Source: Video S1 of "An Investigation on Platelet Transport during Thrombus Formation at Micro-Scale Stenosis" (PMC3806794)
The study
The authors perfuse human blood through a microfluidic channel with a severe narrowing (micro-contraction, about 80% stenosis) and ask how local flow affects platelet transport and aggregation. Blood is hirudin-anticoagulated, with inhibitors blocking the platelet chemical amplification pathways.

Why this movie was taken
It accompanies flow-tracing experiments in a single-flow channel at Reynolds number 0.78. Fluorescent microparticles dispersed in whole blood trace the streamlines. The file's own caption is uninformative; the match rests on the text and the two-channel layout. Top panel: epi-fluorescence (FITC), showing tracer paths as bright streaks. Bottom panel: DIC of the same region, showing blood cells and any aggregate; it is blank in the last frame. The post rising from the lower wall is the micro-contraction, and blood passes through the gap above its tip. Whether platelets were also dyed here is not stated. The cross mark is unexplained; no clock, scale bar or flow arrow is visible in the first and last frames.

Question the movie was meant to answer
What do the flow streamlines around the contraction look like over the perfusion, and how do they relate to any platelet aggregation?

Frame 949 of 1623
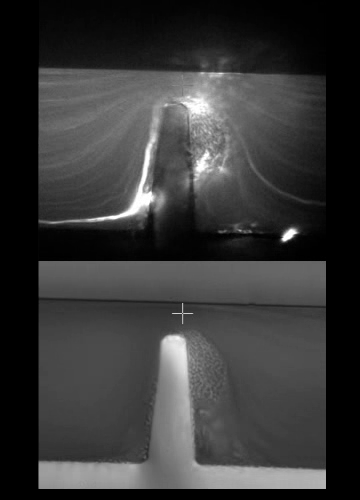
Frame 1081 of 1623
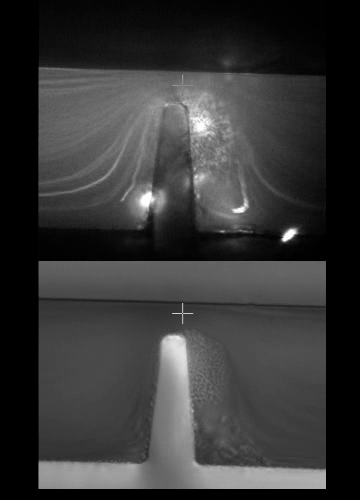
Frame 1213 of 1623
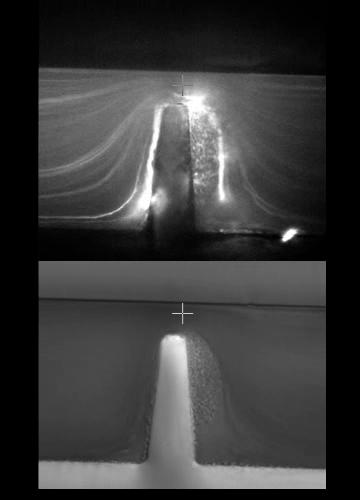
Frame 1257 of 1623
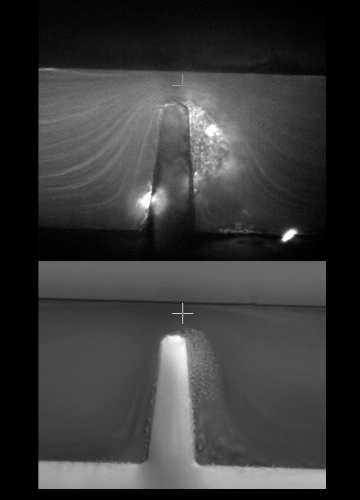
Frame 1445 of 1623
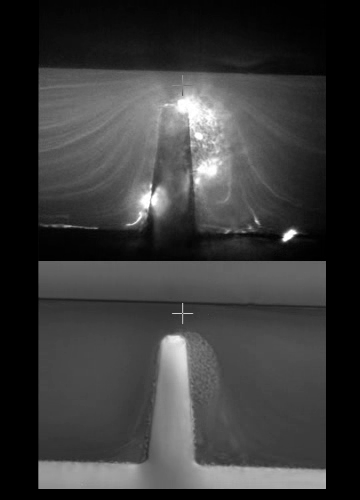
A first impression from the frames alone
A comet-shaped track joins the aggregate's root to the pocket below: possible underside delivery or release. Seen: at 1149 a very bright compact head sits at the aggregate's lower end with a straight tail running down beside the flank. No comparable head is there at 1103 or 1195. In a long exposure, a bright head means dwelling and a tail means transit. Inference: either the return flow carried a particle up the flank and it stalled at the root, or the root held it and let it go. Either would be the most direct link in this movie between the eddy and gain or loss at the aggregate's underside. One exposure cannot give direction.

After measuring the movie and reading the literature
Comet-shaped bead track beneath a platelet clump
In 1 of 197 camera exposures a very bright bead, or two overlapping ones, draws a comet shape at the lower edge of a platelet clump; the bright head was not there one exposure before or after, and nothing shows that it delivered material to the clump or released any from it.

A platelet aggregate behind the post shelters a small vortex, which tracer beads draw as streaks. The first reader saw a comet at frame 1149 and asked whether it shows delivery to, or release from, the underside of the aggregate.

The tests needed to decide that mostly cannot be run, and the one that could came out against a simple flow explanation. If the flow always slows beneath the aggregate, other tracks along the post should brighten toward their upper ends. Of 31 automatically detected tracks 5 did, while 10 were brighter at the lower end. Direction, depth, contact and identity cannot be recovered from one exposure in one plane, and there is no second movie.

The comet itself is real, in 1 of 197 exposures. Brightness in the head box goes 113, 238, 119 in successive exposures while a fixed bright spot stays at 226, 224, 227. The head lies on the lower edge of the aggregate in DIC, and the tail runs down the post for about 20 pixels without a gap. If one particle made both, at least 70% of the recorded light came from the head.

The neighbouring exposures limit both stories but do not clear the field. The head site was empty before and after, and the same detector does find objects that remain at the root, for example through exposures 110 to 130, so lasting capture at that site is excluded for this head. Beside the tail, however, a small spot on the post wall was bright in the exposures before and after the comet, and dim either side of those. I had missed this at first. It leaves brief holding, or release from the wall, possible. DIC texture under the aggregate changed no more than usual.

Chance overlap is a serious rival. A saturated blob was somewhere in the root zone in 52 of 137 exposures, and frame 1441 shows a parked bead with a separate streak below it. Frame 733 is a better hint of brief holding: a bead on the flank with a track to the vortex floor, a bead slightly lower next, then none.

The source paper already reports the vortex in Fig 10 and speculates that it carries platelets to the bottom of the thrombus. The nearest other paper opened links expansion vortices to thrombus size. What is left is one unplotted exposure.

My reading, at about 45%, is one tracer passing in the known vortex without capture; overlap of two particles is about 27%, brief holding 18%. Neither delivery nor release is shown.

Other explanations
1. Two overlapping particles, about 27%. For: a saturated blob occupied the root zone in 52 of 137 exposures from e60 (15 runs, 10 of one exposure), and flank tracks were detected in 28 of 168 exposures from e29, so coincidence is not rare. Frame 1441 shows a bead present since earlier exposures with a separate short streak below it. Against: no gap at 1153, and this head was not there before.
2. Brief adhesive holding at the root or adjacent post wall, about 18%. For: the wall spot at e138-e140; at 733 a ring-like bead on the post flank joins a track to the eddy floor, a bead lies 9 px lower at 742, none by 748. Against: head gone within one interval; DIC change ordinary.
3. Release of a held particle from wall or root, about 5%. For: wall spot bright at e138. Against: no head at e138; a wall spot is bright again at e140; expected return flow runs the other way.
4. A pass at another depth without slowing or contact, about 5%. For: the tail widens from 3 to 7 px toward the head. Against: the head is also far brighter, and saturation alone can widen it.
5. Lamp flash, gain change or splice: excluded by static references.

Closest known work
Nearest: PMC3806794, the source (opened). Same movie and vortex, and delivery to the aggregate bottom offered as speculation. Left as new: only the description of one unplotted exposure; no new mechanism.
PMC12581891 (opened in passages): sharp-expansion stenotic chip, expansion-zone vortices by CFD and ghost-particle velocimetry, vorticity correlated with thrombus size. Differs: vortex set by chip geometry, ensemble flow fields, no single-tracer dwell in the passages read.
Not opened, search openings only: PMC7994556 (CFD of a hump-shaped stenosis); PMC7739908 (flow at initiation of high-shear aggregation).

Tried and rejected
Lamp or gain flicker: static references steady. Frame repetition as persistence: 541 decoded frames reduce to 197 exposures. General slow spot from brightening of other tracks: 5 of 31 for, 10 of 31 against. DIC gain or loss at the root: ordinary. My first reading that nothing was present beside the comet before or after: corrected, because a wall bright spot was present. The e140 bead at (216,129) as the same particle: identity untestable. Earlier tally of one-exposure root blobs (7, by no neighbour within 12 px) differs from the zone-occupancy tally (10 one-exposure runs of 15), because some beads cross the zone edge and two sit near static wall specks. Speeds not given. Six literature searches.

